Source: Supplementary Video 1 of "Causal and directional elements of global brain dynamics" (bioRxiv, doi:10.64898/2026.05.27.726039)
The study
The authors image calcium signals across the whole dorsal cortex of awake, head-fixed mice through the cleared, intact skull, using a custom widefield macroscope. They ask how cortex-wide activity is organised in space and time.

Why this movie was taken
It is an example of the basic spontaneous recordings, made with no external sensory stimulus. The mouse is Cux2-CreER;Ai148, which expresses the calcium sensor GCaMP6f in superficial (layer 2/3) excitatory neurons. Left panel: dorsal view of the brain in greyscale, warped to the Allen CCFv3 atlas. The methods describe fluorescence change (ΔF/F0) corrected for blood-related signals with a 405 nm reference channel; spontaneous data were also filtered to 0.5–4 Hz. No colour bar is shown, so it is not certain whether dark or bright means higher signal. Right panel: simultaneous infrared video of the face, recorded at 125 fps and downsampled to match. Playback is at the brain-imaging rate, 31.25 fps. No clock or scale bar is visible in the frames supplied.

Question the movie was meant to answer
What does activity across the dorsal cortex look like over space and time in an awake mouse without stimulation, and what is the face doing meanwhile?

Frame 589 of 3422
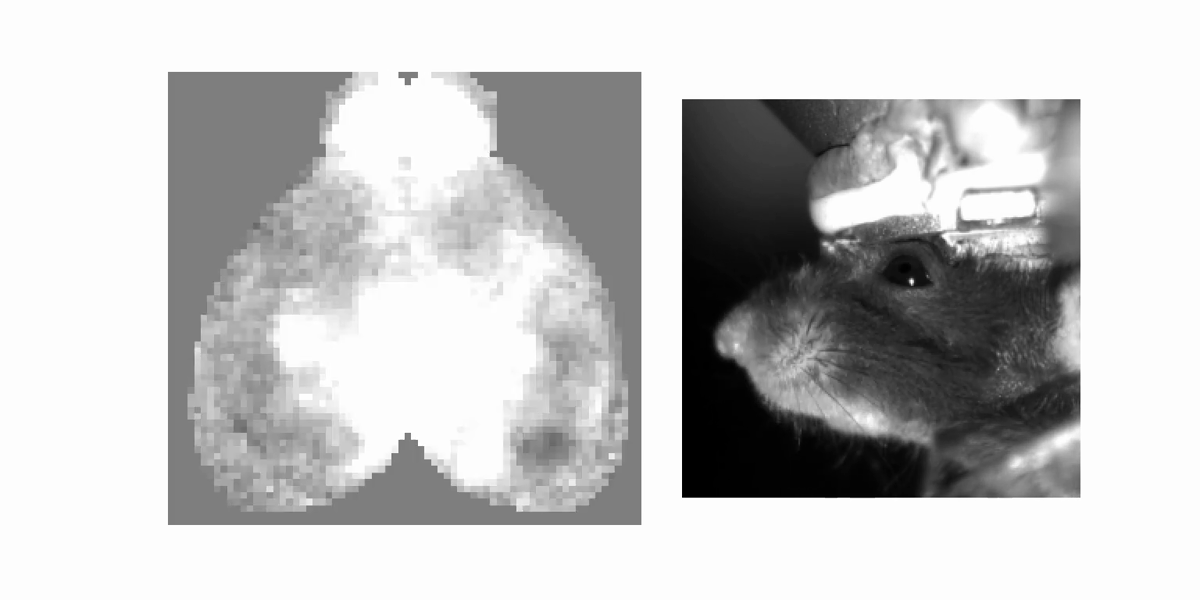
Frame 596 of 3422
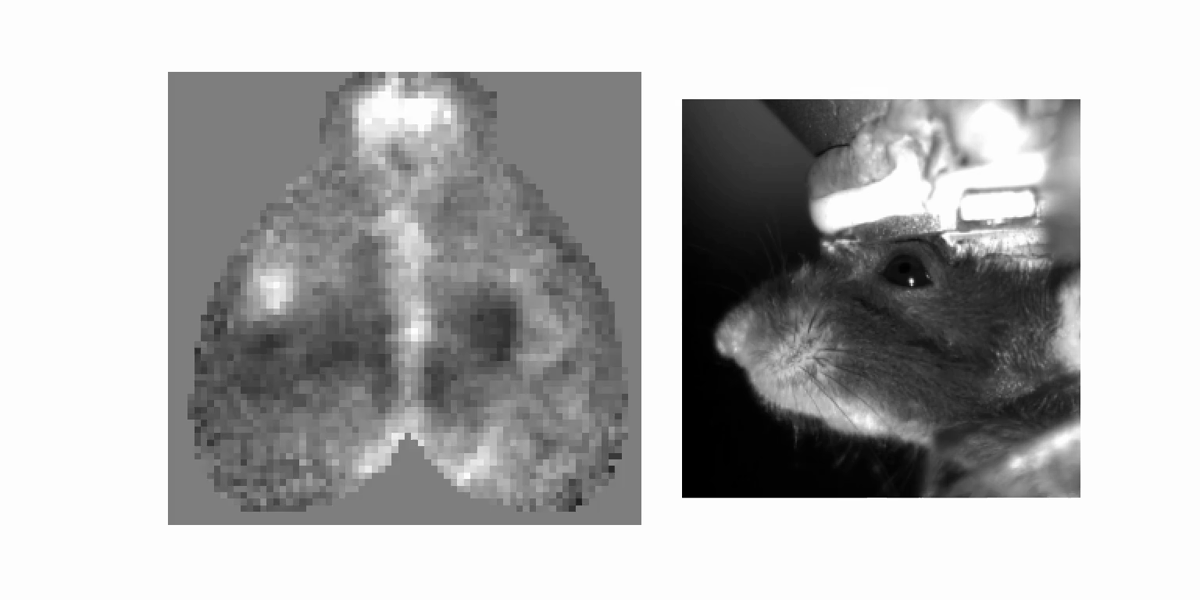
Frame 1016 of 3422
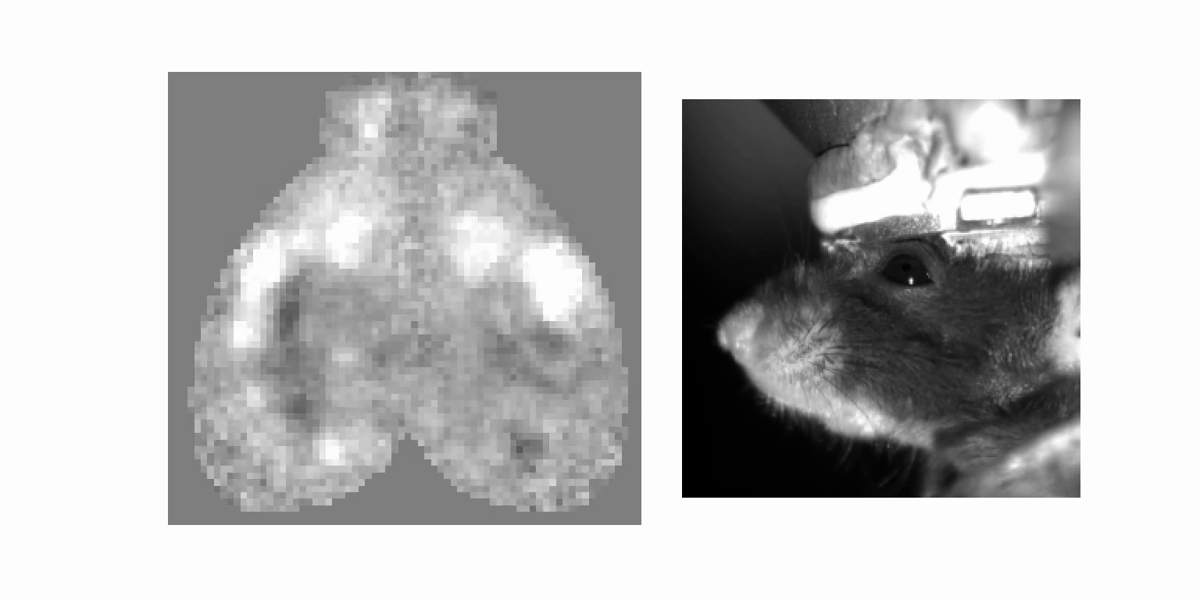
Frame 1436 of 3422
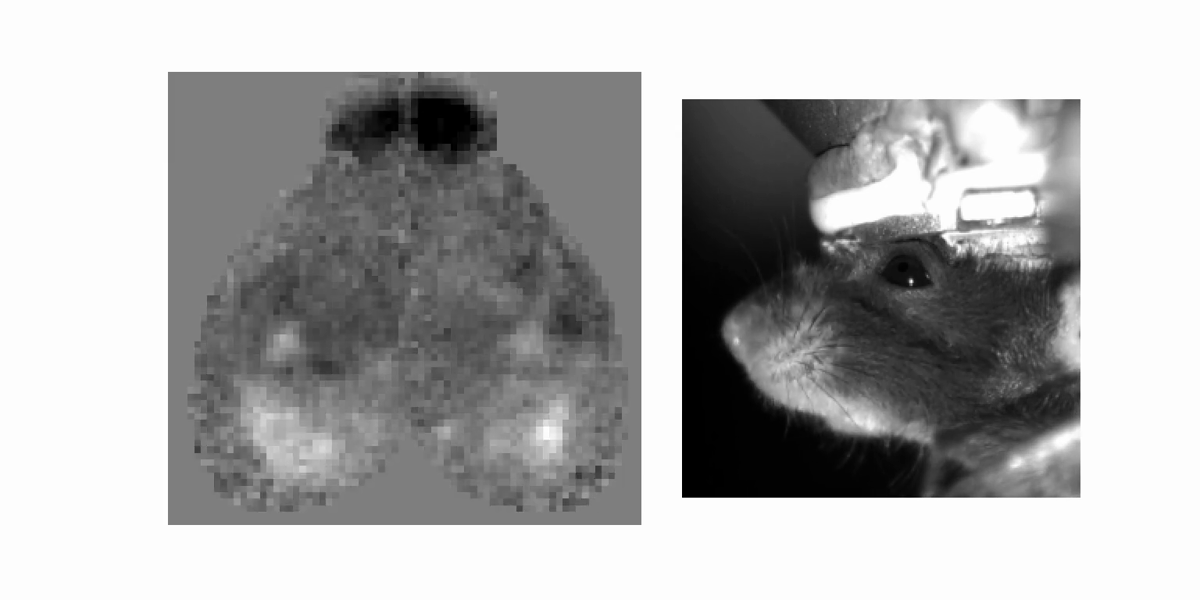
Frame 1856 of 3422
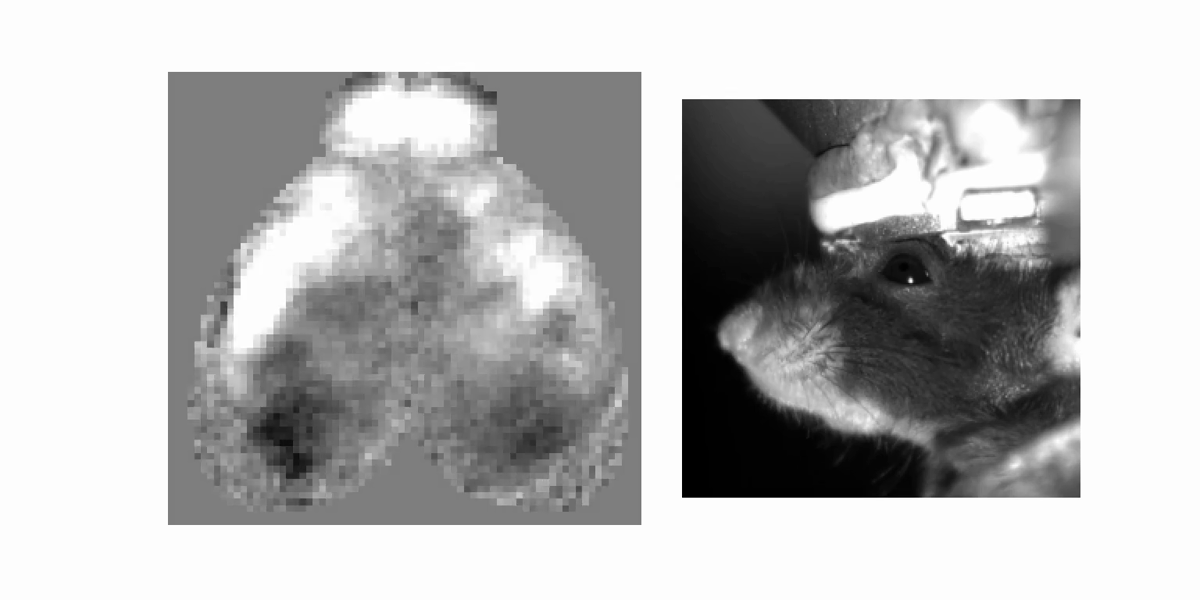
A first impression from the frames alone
Eyelid closure is followed by network-wide medial recruitment on some occasions but not others. Seen: the lid closes at frame 573 and medial cortex saturates by 589; the same pairing occurs near 55.3-55.5 s, and partial closure near 88.2 s is followed by saturation at 2766. Closures near 13.1 and 43.0 s bring no such event. The summary measured three of five closures followed within 0.6 s, against about 3% of such windows. Inference: there may be two kinds of closure, a simple blink and one embedded in a startle-like or whole-body movement or arousal change, with only the second recruiting limb and retrosplenial cortex. The limb emphasis suggests body movement outside the face camera. Cortex is already dark at the 18.3 s closure, so the blink need not be the cause. Five events are few.

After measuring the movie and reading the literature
Some eye closures coincide with midline brain bursts
In one film of one mouse, three of five eyelid closures are followed within 0.6 s by very strong activity in limb and midline cortex, but all five closures happen during visible movement, and the size of that movement does not explain which closures carry a burst.

What could not be tested comes first. Limbs are out of view, the unfiltered and 405 nm data are not supplied, and no other movie shows a face. Everything below is one mouse, one film, five closures.

The mouse closes its eye at 13.1, 18.3, 43.0, 55.4 and, partially, 88.2 s. After three of the five, limb, parietal and retrosplenial cortex on both sides becomes so bright that 34-70% of medial pixels clip. These three reach the 97th-99th percentile of the film within 0.58 s; the other two are ordinary. Such levels occur in 4.6% of windows, and shifting the closure times gives p of about 0.005, with a cut chosen after looking. The observation is there.

Its order is less clear. The medial trough comes before closure in two of the three cases. The zero-phase 0.5-4 Hz filter gives a simulated single transient a false preceding trough of 40-74% of its peak, so neither the dark phase nor the sequence can be taken at face value.

The proposed split into simple and whole-body blinks came out against. All five closures fall in strong movement. Six of seven motion measures do not separate burst from no-burst closures, and the seventh points the wrong way. The deepest closure has no burst and the shallowest has one.

Movement itself is linked to the bursts: with closures removed, they follow 10.5% of high-motion and 1.2% of other windows (p = 0.004), and five of six large medial peaks follow strong shoulder movement; one, at 57.4 s, does not. Three of the six have no closure just before. The closure maps correlate with the paper's Medial Associative and Somatomotor elements, which the paper shows are commoner in active and running states; its text does not analyse eyelids.

Does closure add to movement? Bursts follow 3 of 5 closures and 2 of 14 closure-free bouts of matched shoulder motion (p = 0.084). Other choices give p from 0.037 to 1.0, with 2 of 16 below 0.05. This is a hint only.

A vascular or mechanical contribution is likely: four of five closures come with an extreme midline dip. It does not suffice, since the 13.1 s closure has the dip without the burst and the bursts stay at the 92nd-99th percentile after midline regression, although the one at 55 s shrinks from 114 to 45.

My reading (about 65%, cause inferred) is that closures belong to movement bouts that favour known medial events. Related work opened: mouse twitch bouts and human blink-linked arousal. The closest mouse blink study could not be opened.

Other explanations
1. Two kinds of closure, simple blink versus blink in a body movement (first reader). Test: motion in recruiting (18.3, 55.4, 88.2 s) versus non-recruiting (13.1, 43.0 s) closures. It came out against: 6 of 7 motion measures do not separate them; the seventh, head-plate region, separates in the opposite direction (0.10-0.16 with burst, 0.29-0.30 without), which a 3/2 split gives by chance 20% of the time per measure. None of the five is a blink without movement. Hidden limb movement is untested. About 10%.

2. Brain motion or venous/blood artefact of the bout. For: sinus-shaped bands at 403, 577, 2743 and 2749, a bright right rim at 2755, the sinus dip in 4 of 5 closures, medial-midline correlation 0.76. Against: the 13.1 s closure has the dip (-111) and no burst; with the midline regressed out, the three bursts stay at percentiles 99, 92 and 97, although at 55.4 s this falls from 114 to 45; bilateral area-shaped maps; 405 nm and motion correction in Methods. The midline ROI overlaps real midline cortex, so the dip is not proof either way. About 12% as the whole cause; a contribution is likely.

3. Chance with five events and post hoc cuts. About 10%.

4. The lid closure itself (sensation or darkness) drives medial cortex. Against: the deepest closure (43.0 s) gives none, the shallowest gives one; the trough precedes two; V weights are not raised (percentiles 8-68). About 3%.

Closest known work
Nearest opened: the source preprint itself. Same: medial elements linked to face movement and running, in this genotype. Left over: alignment to eyelid closure, here 3 of 5 events.

PMC13326863 (opened, passages): in head-fixed mice brief whisking events come with whole-body twitches and pupil dilation. Same kind of multi-effector bout; differs in studying auditory cortex, with no blink or medial map in the passages read.

PMC11100883 (opened, passages): in humans, spontaneous blinks go with BOLD activation of arousal nuclei and thalamus, shaped by vigilance. Same idea; differs in species, time scale and regions.

PMC9908322 (Turner, Gheres and Drew 2023, 'Relating pupil diameter and blinking to cortical activity and hemodynamics across arousal states'; title): probably the closest mouse work, not openable, so it may already contain this result.

PMC11209646: only its opening was seen; not opened.

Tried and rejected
Lid-to-cortex order below 0.19 s: intermediate frames are not kept, and very brief blinks may be missed, so 'no closure' events could hide one.
Pupil as arousal readout: raw pupil area is slightly lower after every closure and confounded by partial lid cover.
Visible motion as separator of the two kinds of closure: fails in 6 of 7 measures and is reversed in the seventh.
Matched-bout comparison: p 0.037-1.0 over 16 variants; at the stricter shoulder cut, closures and bouts are equal, 1 of 3 each.
Vessel signal as sole cause: not supported by midline regression and the 13.1 s closure.
The title card (frames 1-91) was excluded.

